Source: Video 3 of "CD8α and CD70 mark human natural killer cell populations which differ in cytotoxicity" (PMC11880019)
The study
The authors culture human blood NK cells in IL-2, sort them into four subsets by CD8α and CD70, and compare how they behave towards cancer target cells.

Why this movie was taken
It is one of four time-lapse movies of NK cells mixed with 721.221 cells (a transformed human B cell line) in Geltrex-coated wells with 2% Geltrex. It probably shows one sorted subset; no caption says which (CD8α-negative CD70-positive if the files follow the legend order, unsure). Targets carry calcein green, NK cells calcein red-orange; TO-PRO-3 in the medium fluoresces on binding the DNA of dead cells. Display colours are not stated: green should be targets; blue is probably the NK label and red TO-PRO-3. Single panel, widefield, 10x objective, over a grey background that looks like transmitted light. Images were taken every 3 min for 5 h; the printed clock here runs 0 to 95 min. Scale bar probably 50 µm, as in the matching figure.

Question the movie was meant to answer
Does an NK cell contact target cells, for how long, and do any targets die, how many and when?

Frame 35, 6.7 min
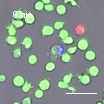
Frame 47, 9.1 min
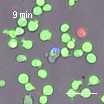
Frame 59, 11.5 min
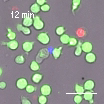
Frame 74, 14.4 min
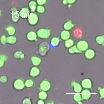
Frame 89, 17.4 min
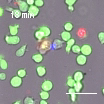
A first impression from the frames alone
Calcein leaves within one interval but nuclear dye enters over tens of minutes, at very different rates per victim. Seen: victims lose most calcein in about 3 min, yet the first lacked clear TO-PRO-3 about 33 min later. The second gains tint gradually for over an hour, one ghost stains most strongly, and another stays almost free of dye at 95 min. A fully stained dead cell in the same field shows the channel works. Inference: both dyes are small, so pore size alone is a weak explanation. Resealing after calcein loss, intact nuclear envelope or compact chromatin, or different damage per hit could each contribute. It matters because a dye-entry death score would miss or delay most kills here.

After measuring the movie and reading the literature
Killed cells empty quickly but stain slowly, unequally
After a natural killer cell attacks, its targets lose most of their green dye within minutes, but in five of the six dead cells measured in this movie the red dead-cell dye then built up slowly over tens of minutes, and in one it hardly built up at all.

The tests that would settle the cause, lysed control cells, a second dye, a resealing tracer and raw images, cannot be run from these files. What follows separates what is seen from what is guessed.

Seen: a B-cell target hit by the NK cell loses most of its green dye in minutes. In 6 of 7 victims timed (five here, two in Video 4) more than half the remaining signal went in one 3-min interval. It is not a rule: the third victim had already dimmed for 12 min, a late one took two intervals, and the first passes only by the score that NK blue distorts.

Seen: the DNA dye TO-PRO-3 follows slowly. In 5 of 6 ghosts measured here red rose at about 0.3 to 1 display units per minute; the best-tracked went from 4 at 21 min to 39 at 95 min without a plateau. One pale ghost, which had lost its green in one step, stayed flat or nearly so. The two isolated ghosts hold up under three disc sizes and a blue-free score; the first, ballooned and right-hand ghosts are less clean because of neighbours. The first victim was faintly stained by 33 min, contrary to the first reading. In other movies, one Video 4 ghost rose fast while another in its field did not, and both Video 2 ghosts stayed unstained beside red debris.

Inferred: no special barrier is needed. Emptying calcein takes about one cell volume of exchange, whereas lighting a genome from 1 µM dye takes the dye in hundreds to thousands of cell volumes (estimate). A restricted leak gives fast loss and slow gain, so the reader's argument against pore size fails. Electroporation work in U-937 cells makes the related point that DNA-dye signal waits on binding, while calcein does not. This does not explain the pale ghost. Resealing, poor DNA or a tiny remaining leak all remain open.

The source paper draws the same order, green, grey, red, and ends time to kill at grey, so its counts appear not to rely on dye entry. It shows no dye curves. Its second marked death, at 18 min, coincides with a passing blurred red body and merits a check in raw data.

The nearest assay paper opened, PMC8008054, uses the same targets and dyes without reporting this lag in the passages read. What is new is small: per-victim slopes for one NK cell. It is mainly a caution for scoring kills by DNA dye alone.

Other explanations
1. Display scaling hides early red. Cannot be tested without raw data. Against: background red drifted visibly early (R−B −13 to 0 by 15 min), so faint red does not appear clipped, and victims differ within one image. About 15% as the whole story.

2. Overlap, focus or neighbours. Real for some: a blurred red body crosses the first victim at 18 min; the right-hand ghost lies beside debris; slopes change with disc size for the first (0.43–0.72) and ballooned ghost (0.62–1.20). Against: the second and lower ghosts stand apart for most of their tracks and still rise. About 7% as the whole story.

3. Resealing after calcein loss. For: one flat ghost of 6 here and 2 of 2 in Video 2, where the isolated ghost keeps a steady green residue (G−B 20–24). Against: 5 of 6 here keep gaining dye. No tracer test. About 25% for the flat ghosts.

4. Nuclear state. A nuclear-envelope barrier is unlikely because dyes this small pass nuclear pores (established knowledge); degraded or compact DNA could set brightness. About 20% for differences between victims.

5. Different hit size or killing mode. Not measured; cannot be told from leak area. The stepwise dimming of the third and late victims would fit repeated or smaller hits.

6. Bleaching or quenching of calcein. Against: neighbours stay green and victims change shape as they dim. Under 3%.

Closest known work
Nearest for the assay: PMC8008054 (opened): 721.221 targets, calcein green, TO-PRO-3, 3-min imaging, time to kill; no calcein-to-dye lag in the passages read. Nearest for the mechanism: PMC5910485 (opened): in electroporated U-937 cells DNA-dye signal is the end of transport, migration and binding, while calcein needs no binding; seconds to minutes, no killer cell.
PMC11880019 (opened; source): grey-then-red schematic, no kinetics.
PMC3171411 (opened): perforin doses that deliver granzyme can leave cells excluding propidium iodide and Sytox Green; recombinant perforin, not calcein-emptied ghosts.
PMC3720895 (opened): after electric pulses some cells swell and rupture with propidium entry within about an hour, unruptured ones reseal; different injury.
PMC3464457 (opened): the slope of calcein leakage reports rate of NK-induced death; no DNA dye.
PMC13017253 (opened): calcein release and propidium uptake compared in bulk for complement killing.
PMC4820656 (opened): calcein loss as NK death readout.
PMC9043813 (search result only, not opened): apoptosis versus necrosis per killed cell.
Left as new: only the per-victim dye slopes for targets of one NK cell, 5 of 6 rising at about 0.3–1 display units per min and 1 flat.

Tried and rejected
Strict 'one interval' loss for all victims: rejected, two of seven clearly dimmed in stages and the first is score-dependent. First victim dye-free at 33 min: rejected. The red/yellow body near the first victim as its stain: rejected, it drifts apart. Following the first victim beyond 44 min: abandoned, ghosts merge. Timing the lower ghost's death: failed. A rising display gain as the cause: not supported, the clipped reference falls slightly and the pale ghost is flat by R−B. Blue spill from the NK cell as the reason the pale ghost looks dye-poor: blue-free R−G still rises only 0.06–0.10 per min. Comparing absolute red between movies: rejected. Nine searches found no paper plotting this lag in NK victims; weak evidence, open papers only.

